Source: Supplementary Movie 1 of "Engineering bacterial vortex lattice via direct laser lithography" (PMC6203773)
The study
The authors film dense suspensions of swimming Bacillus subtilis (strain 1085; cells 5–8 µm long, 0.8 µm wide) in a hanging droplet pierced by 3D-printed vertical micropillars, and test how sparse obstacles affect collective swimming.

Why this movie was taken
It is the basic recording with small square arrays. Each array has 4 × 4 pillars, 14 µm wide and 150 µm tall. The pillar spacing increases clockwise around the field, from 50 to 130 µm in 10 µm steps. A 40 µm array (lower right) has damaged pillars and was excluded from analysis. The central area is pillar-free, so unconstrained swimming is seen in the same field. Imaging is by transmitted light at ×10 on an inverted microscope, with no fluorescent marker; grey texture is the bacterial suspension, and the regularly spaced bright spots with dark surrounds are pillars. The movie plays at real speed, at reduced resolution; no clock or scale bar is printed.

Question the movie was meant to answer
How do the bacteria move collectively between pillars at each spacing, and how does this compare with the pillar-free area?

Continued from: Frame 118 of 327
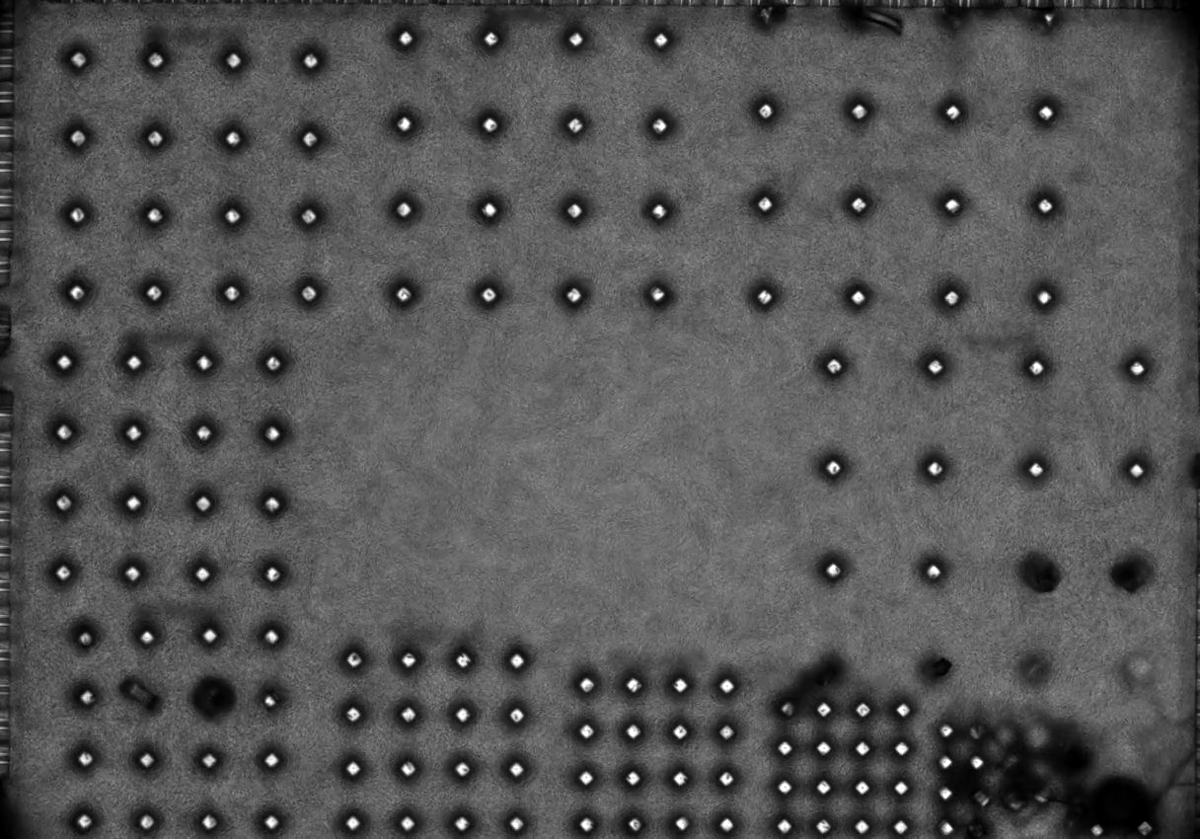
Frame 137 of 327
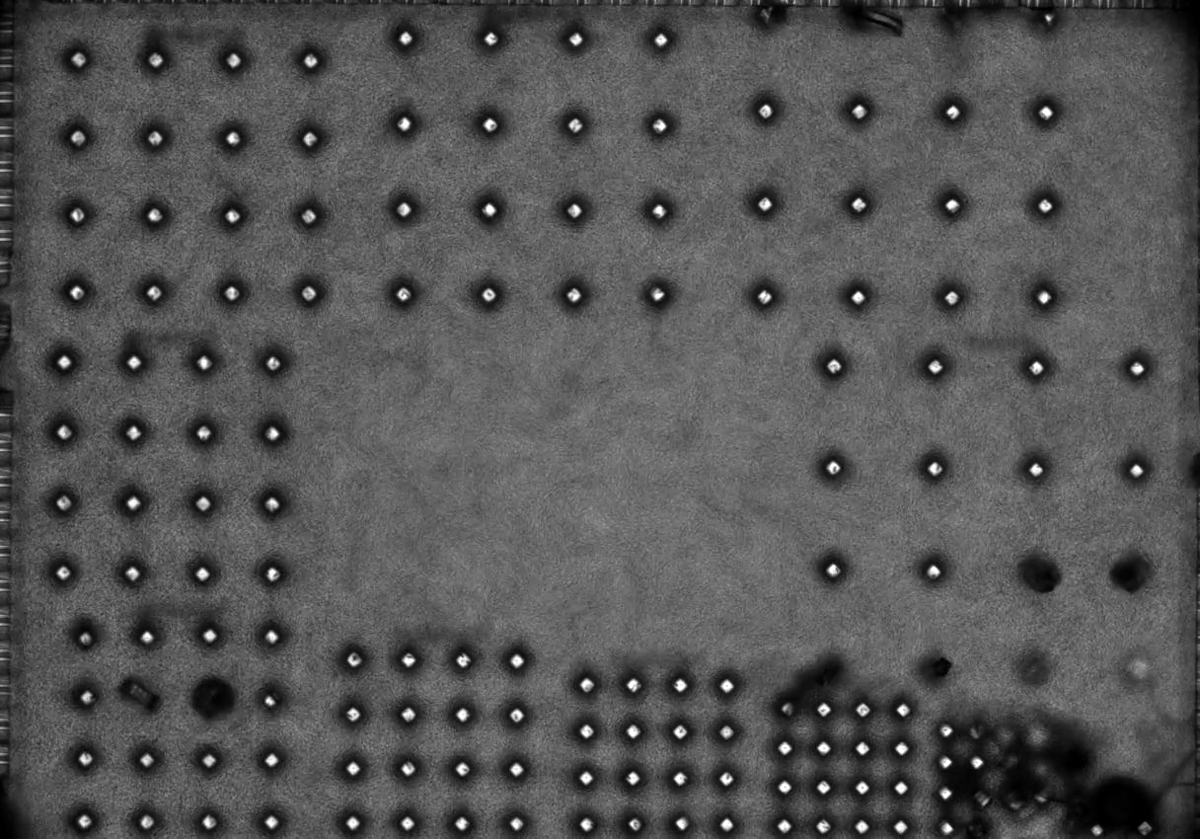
The bacteria in the pillar-free centre let their bent bands dissolve into softer mottling. The arcs in the middle and right half blur during the first half of the interval, and by the end diffuse darker groups lie right of the middle and toward the upper left, with a small paler patch lower down. A dense suspension is nearly incompressible, so streams that converge must push fluid and cells sideways or into another depth. The darker and paler patches may therefore mark cells rising, sinking or tilting, rather than large gains or losses in number.

At the centre's upper border, a short dark wisp appears late beside one pillar of the neighbouring array and points into the open suspension. Cells there move well below the open-area average, so they may be lingering in fluid that the pillar slows, but it is a single faint feature.

Deeper in the arrays, the 70 and 80 µm gaps keep their alternating swirls and the 90 µm array stays close to that pattern. Two or three gaps reverse in each of the 100–130 µm arrays.

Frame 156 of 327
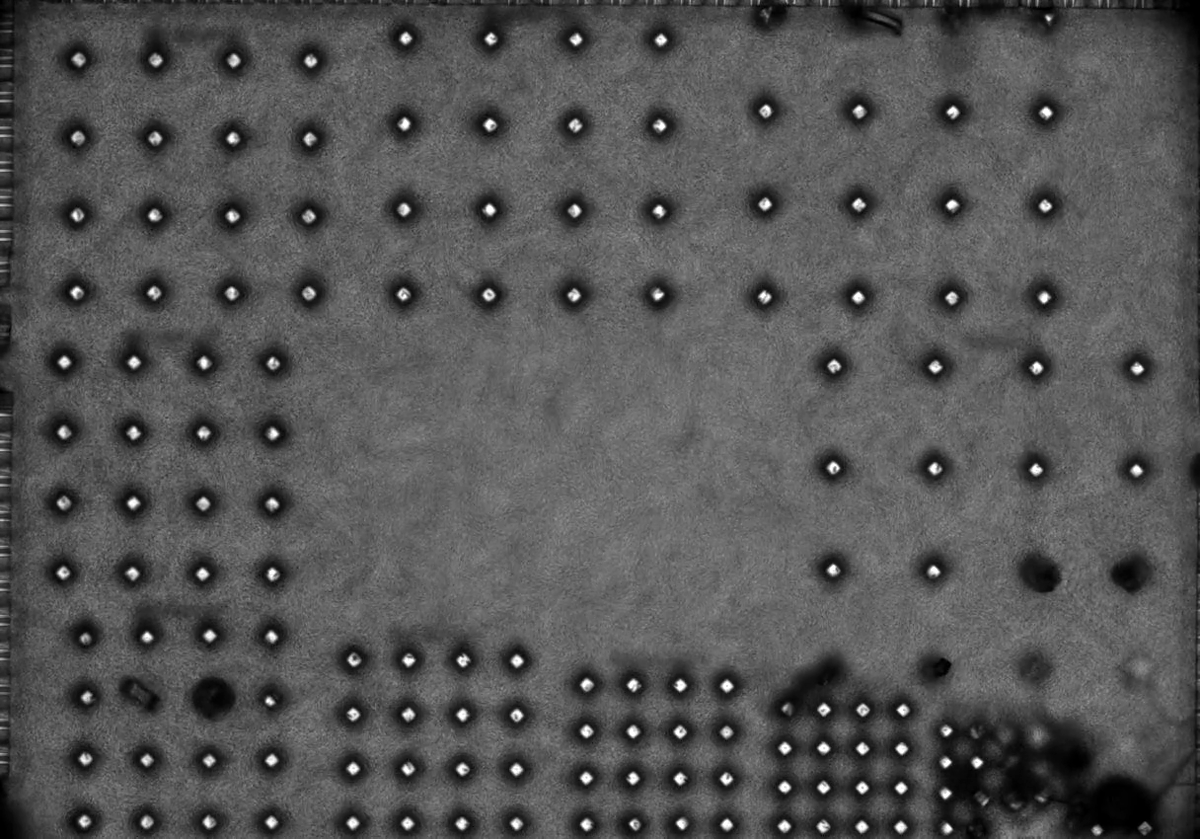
The bacteria in the pillar-free centre gather one diffuse group into a compact patch while a stream carries it. Above the middle, the group tightens and darkens over the first half of the interval and travels about 40 µm, some six cell lengths, at more than 2 µm per frame, faster than the open-area average. The flow around it converges most strongly as it darkens, so cells are probably being collected or tilted there while excess fluid escapes in depth. It then slows, stretches and fades. This patch is thus cells riding a stream, neither a swirl's core nor a stagnation point.

Near the lower left edge, cells form an oblique streak that also fades, and a new darker group appears farther right at the end. The open flow is replaced almost completely: where cells move at the end bears almost no relation to where they moved at the start.

The wisp beside the upper pillar disappears early, so that pillar does not visibly hold the cells. The 70 and 80 µm gaps do hold their flow, every swirl keeping its sense while the open pattern is renewed.

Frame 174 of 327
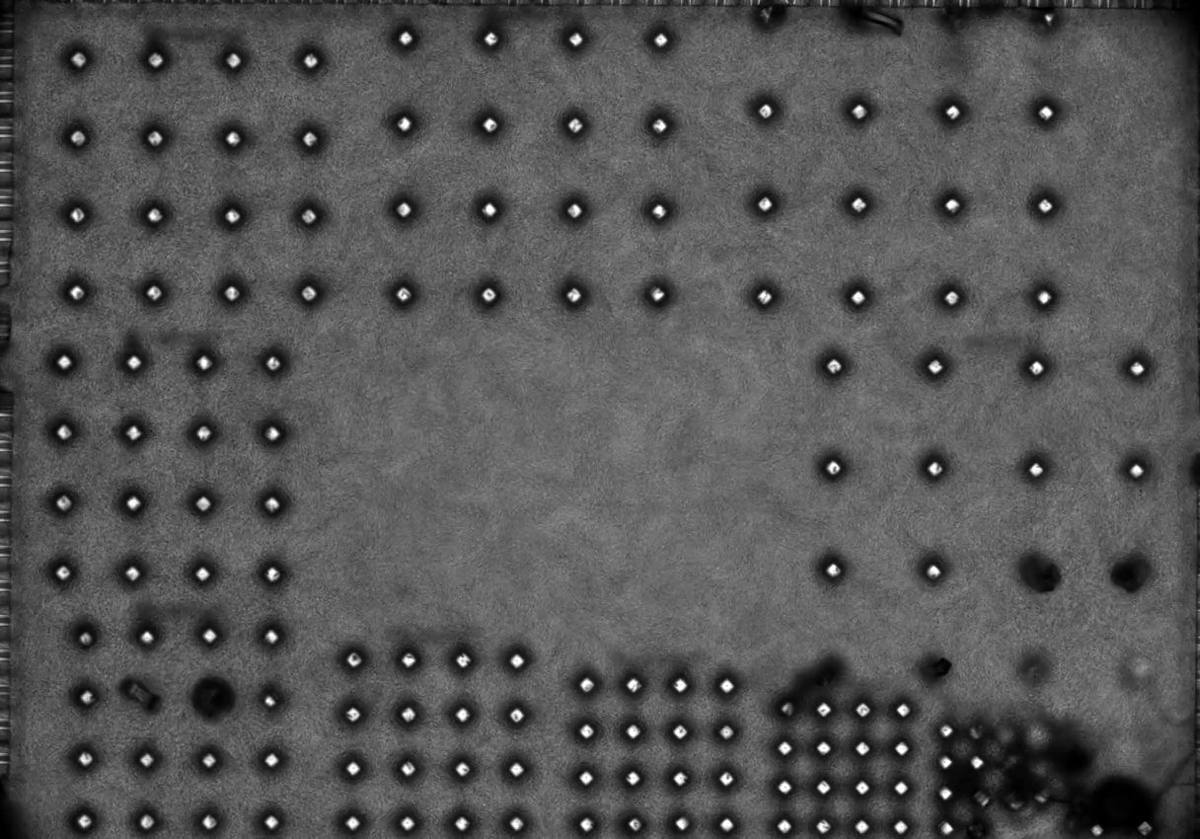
The bacteria in the pillar-free centre hold one compact group in place while rearranging the streams around it. The stretched patch above the middle disappears early, but the darker group to its right persists through most of the interval, shifts by hardly more than a cell length, and only blurs at the end. Cells there move less than 0.6 µm per frame over the first half, while those around it move twice as fast or more, so this is a slow spot. The local flow strains more than it rotates, which points to a stagnation point between streams, where cells gather or tilt, rather than a swirl's core. The group is lost when faster, opposing streams close in and shear it.

The two patches differ: the earlier one was carried by a stream, this one was parked between streams. Meanwhile, short bent bands and broader mottling develop below the middle, so the open suspension is still renewing its streams.

Between the pillars, rotation stays pinned and alternating at 70 and 80 µm. At 90 µm two gaps reverse and the pattern loosens to about seven of nine.

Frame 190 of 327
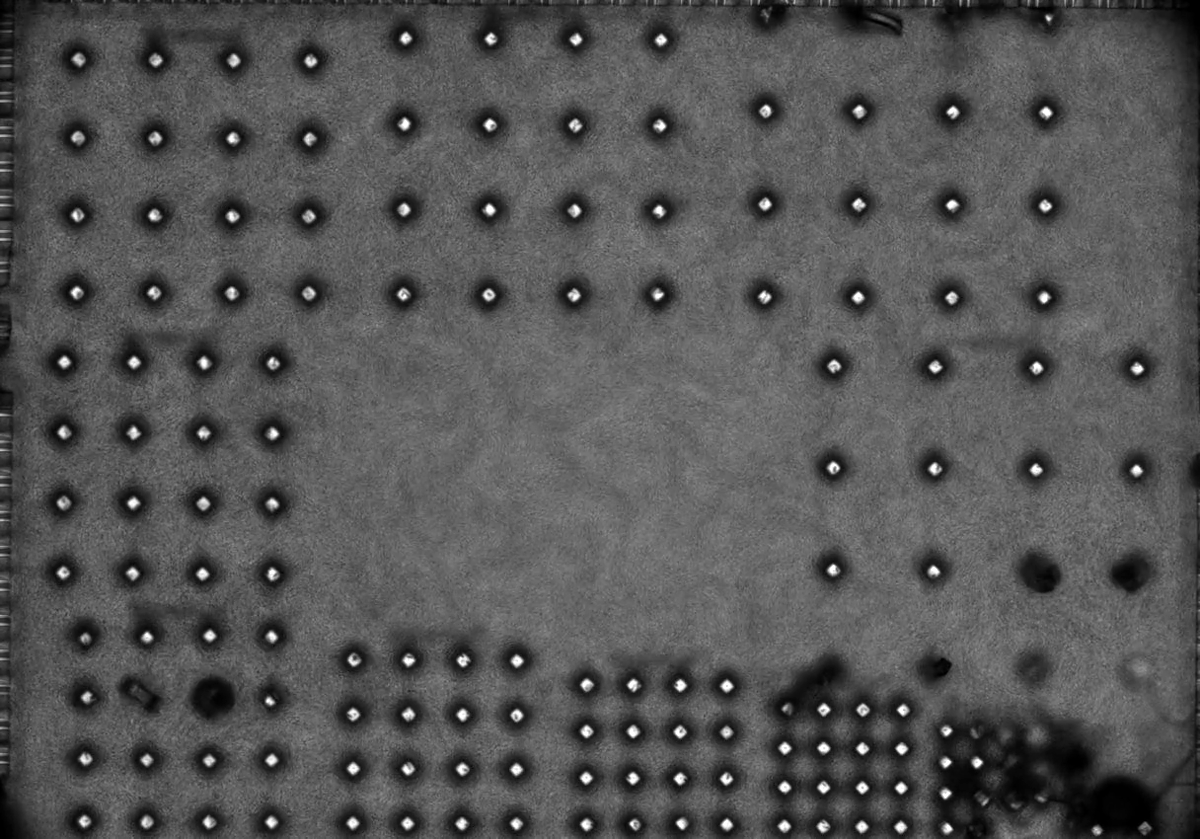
The bacteria in the pillar-free centre reorganise their soft mottling into curved streams again. A paler arched band emerges near the middle in the first half of the interval and lies along a bent jet: cells come up from the lower right, turn through roughly a right angle and run toward the left-hand arrays at 3–4 µm per frame, around the rim of a counterclockwise swirl. The arch's leading tip advances about 50 µm along this course before the band breaks into finer, differently angled streaks. Cells within it probably share an alignment that blocks less light, or are locally sparser. Bent jet and swirl rim are here the same flow, as expected if the bending instability turns a stream until it circles a swirl.

The jet grew where the flow had been weak, so a strong stream can build in about fifteen frames.

Between the pillars, the 70 and 80 µm arrays keep every swirl in its alternating sense. Three gaps at 90 µm, three at 100 µm and four at 110 µm reverse, so wider spacings still fail to hold rotation.

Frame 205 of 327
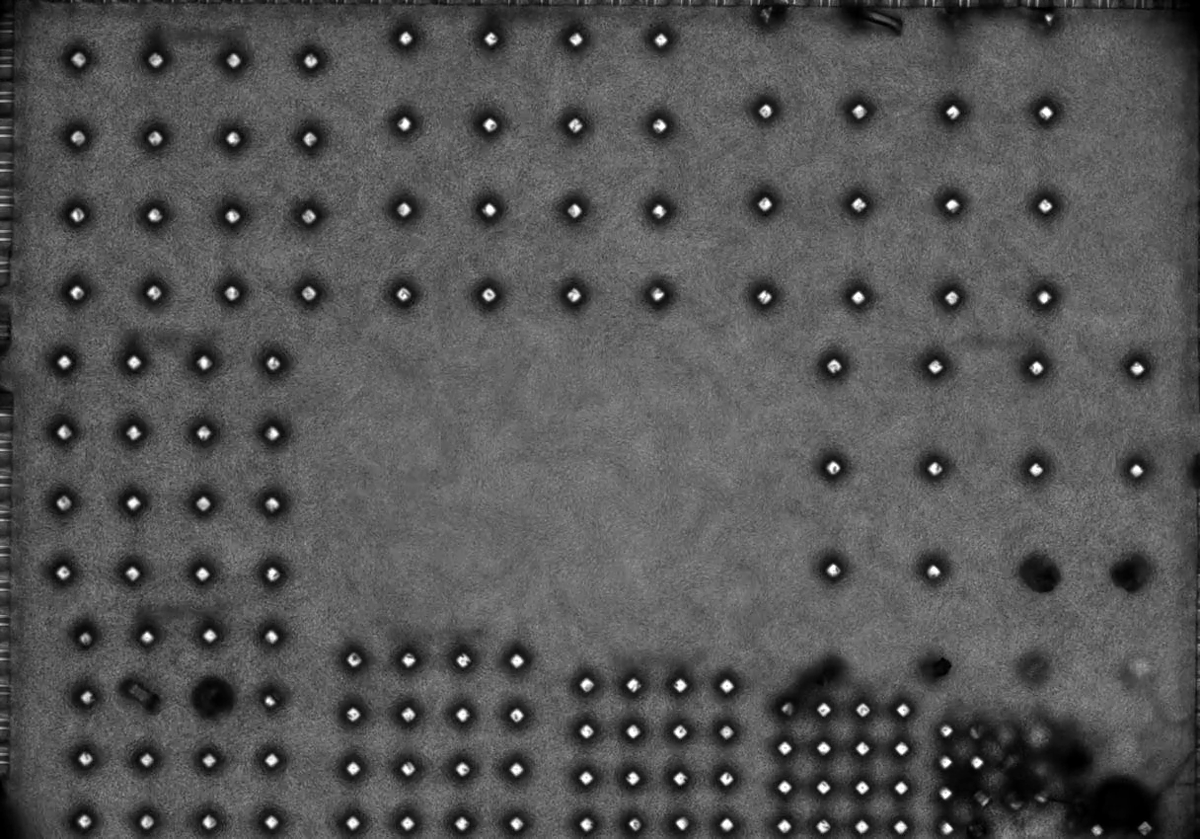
The bacteria in the pillar-free centre replace their curved streams with a briefly straighter one. The bent bands near the middle lose contrast early. A thin, nearly straight dark band then stands just right of the middle, roughly parallel to the nearest pillar column, and has mostly faded by the end, when differently angled mottling remains. Farther left, a second dark band lies along a stream toward the left-hand arrays and outlasts it.

The straight band lies along a jet: cells run toward the upper pillar rows between a counterclockwise swirl on one side and a clockwise one on the other. The jet slows from about 3 to 1 µm per frame while the band fades, so the band probably disappears because its cells lose their shared push. It does not visibly buckle, as the bending instability alone would predict, though drift in depth could also blur it.

Between the pillars, the 90 µm array settles into the full alternating pattern, all nine gaps joining the 70 and 80 µm arrays. At 110–130 µm some gaps still reverse.

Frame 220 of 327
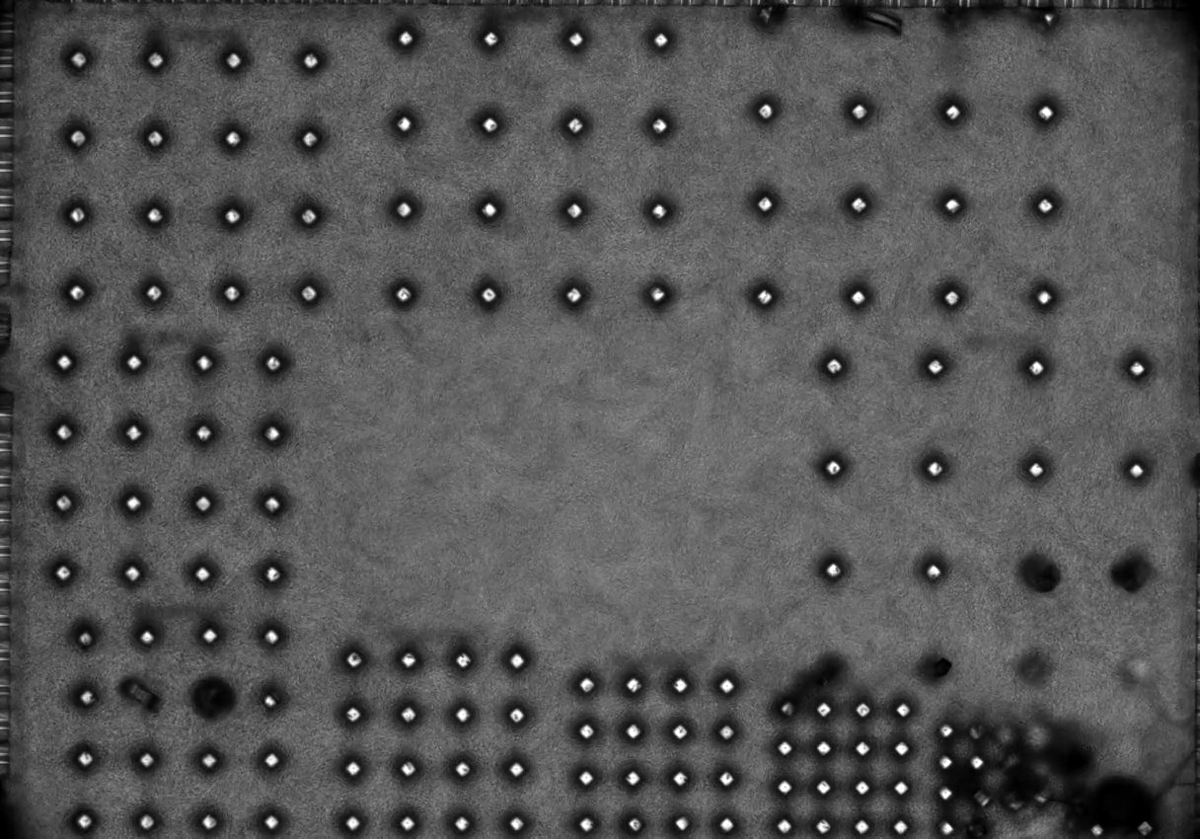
The bacteria in the pillar-free centre rebuild bent, differently angled streams from the soft mottling left by the straight band. Paler and darker groups first alternate around the middle, then short curved bands sharpen across its upper and left parts by the end. They show no common axis, so the straight band's alignment with the pillar column was probably chance and not a direction imposed by the arrays.

At the centre's upper left, a small dark group forms just below the corner pillar of the neighbouring array and persists, changing shape, to the end. It does not sit in slack fluid: cells around it stream toward the pillar at about the open-area average speed. It is therefore more likely the edge of a passing stream, or cells tilting as that stream meets the pillar, than a gathering in the pillar's lee.

Within the arrays, alternating rotation continues in every gap at 70 and 80 µm. The 60 µm array, whose swirls are weak, now alternates almost throughout as well, and the 90 µm array stays near full order.

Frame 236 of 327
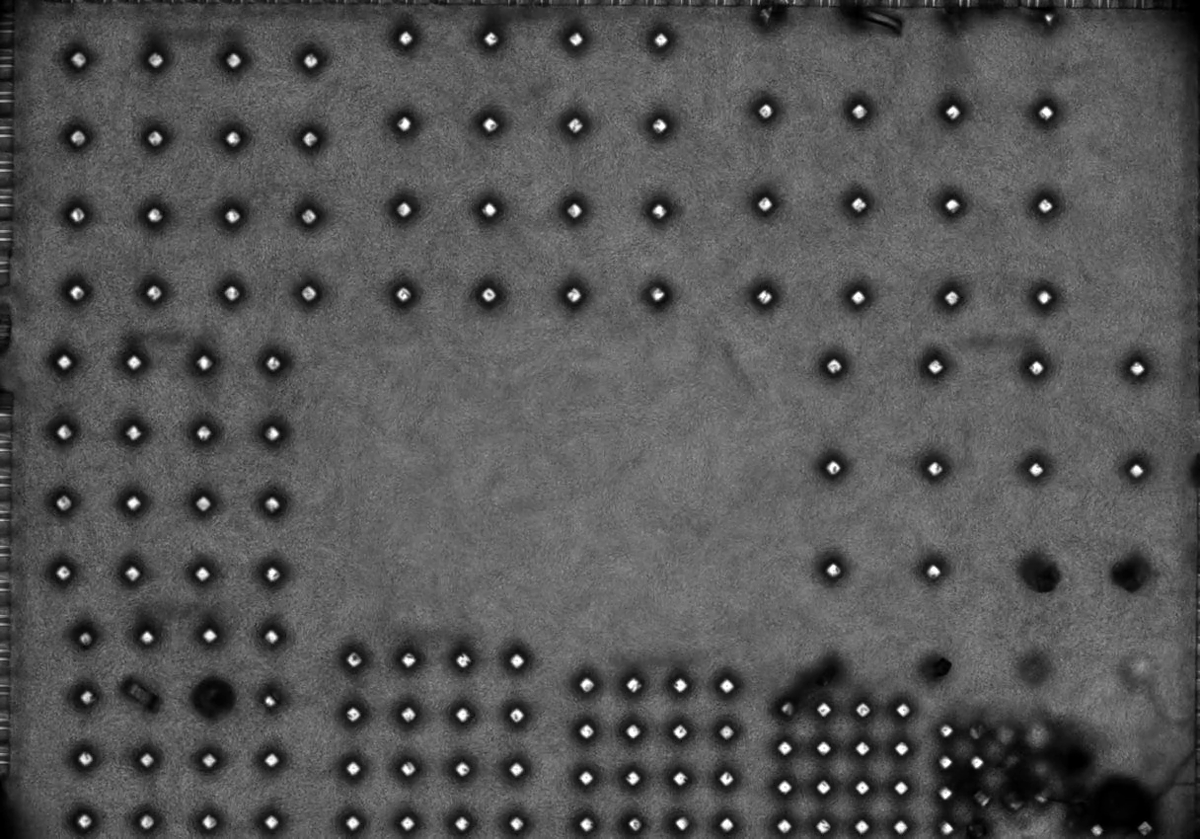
The bacteria in the pillar-free centre draw one compact group out into a long, oblique band. The group appears early at the centre's upper right, below the neighbouring pillar rows. It drifts only some 25 µm, then lengthens and narrows until by the end it spans more than half a pillar gap, roughly ten cell lengths. The local flow strains about one and a half times as strongly as the open-area average, and its stretching direction lies within about twenty degrees of the band. Strain therefore probably stretches the group and turns its rods toward this axis, adding contrast. This is the clearest case so far of a group being deformed before it is lost, although cells joining at its ends could lengthen it too.

The group below the upper-left corner pillar fades early, so that pillar does not hold its cells for long. Softer, bent streaks keep changing elsewhere in the centre.

Within the arrays, rotation alternates in all nine gaps at 60, 70 and 80 µm and nearly all at 90 µm. At 120 µm, five gaps reverse in the same interval.

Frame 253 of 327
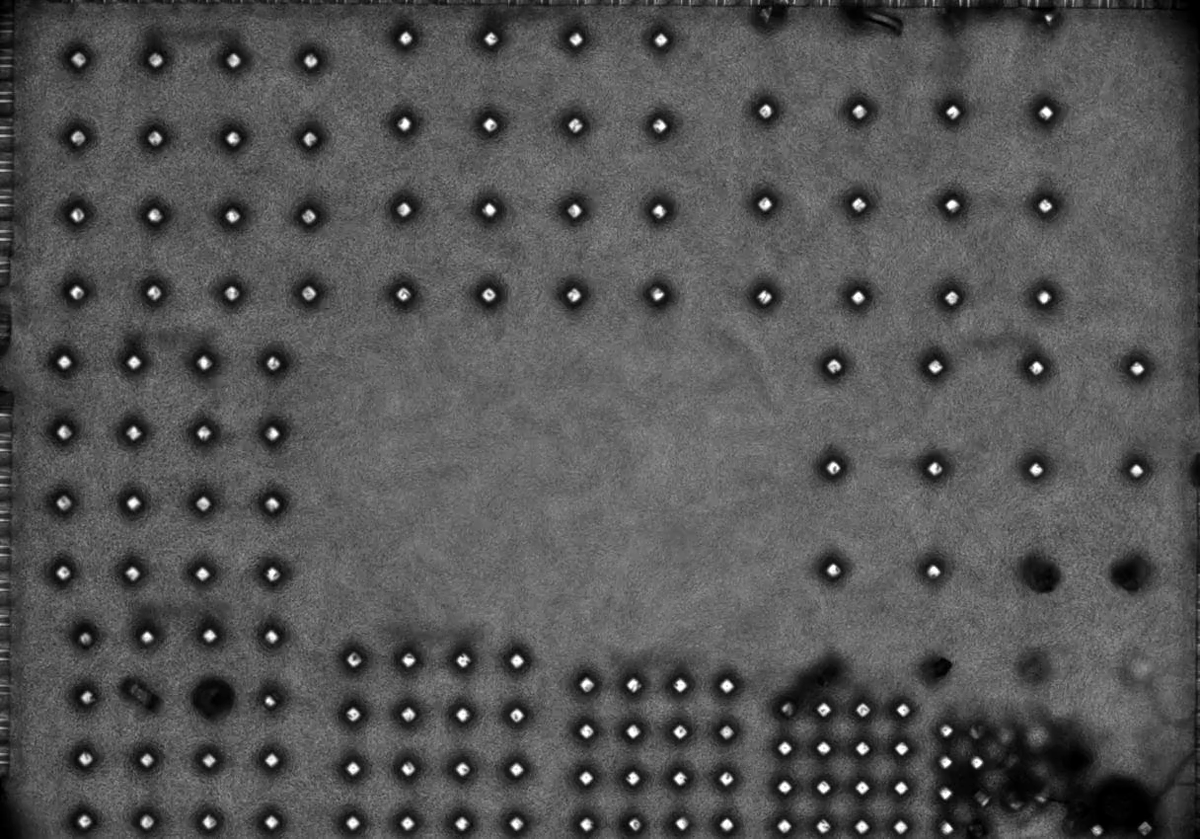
The bacteria in the pillar-free centre keep the oblique band at the upper right through most of the interval, but it broadens, turns counterclockwise by some ten to fifteen degrees and by the end bows into an arc close to where it formed. The strain that stretched it has dropped to about half the open-area average, and the local flow is now mainly rotating counterclockwise, about fast enough to account for the turn. A passing swirl is thus sufficient to turn and bow the band, so the bow is weak evidence for the rods bending themselves.

Near the centre's lower left, cells form short streaks pointing to the adjacent pillar row early on. They lie in a stream leaving that row, which loses half its speed by mid-interval as the streaks vanish. Diffuse darker groups then appear left of the middle.

Within the arrays, the order is at its widest: all gaps alternate at 70 and 90 µm and nearly all at 60 µm. At 80 µm two corner swirls falter and briefly turn the other way near the end, without upsetting the other seven.

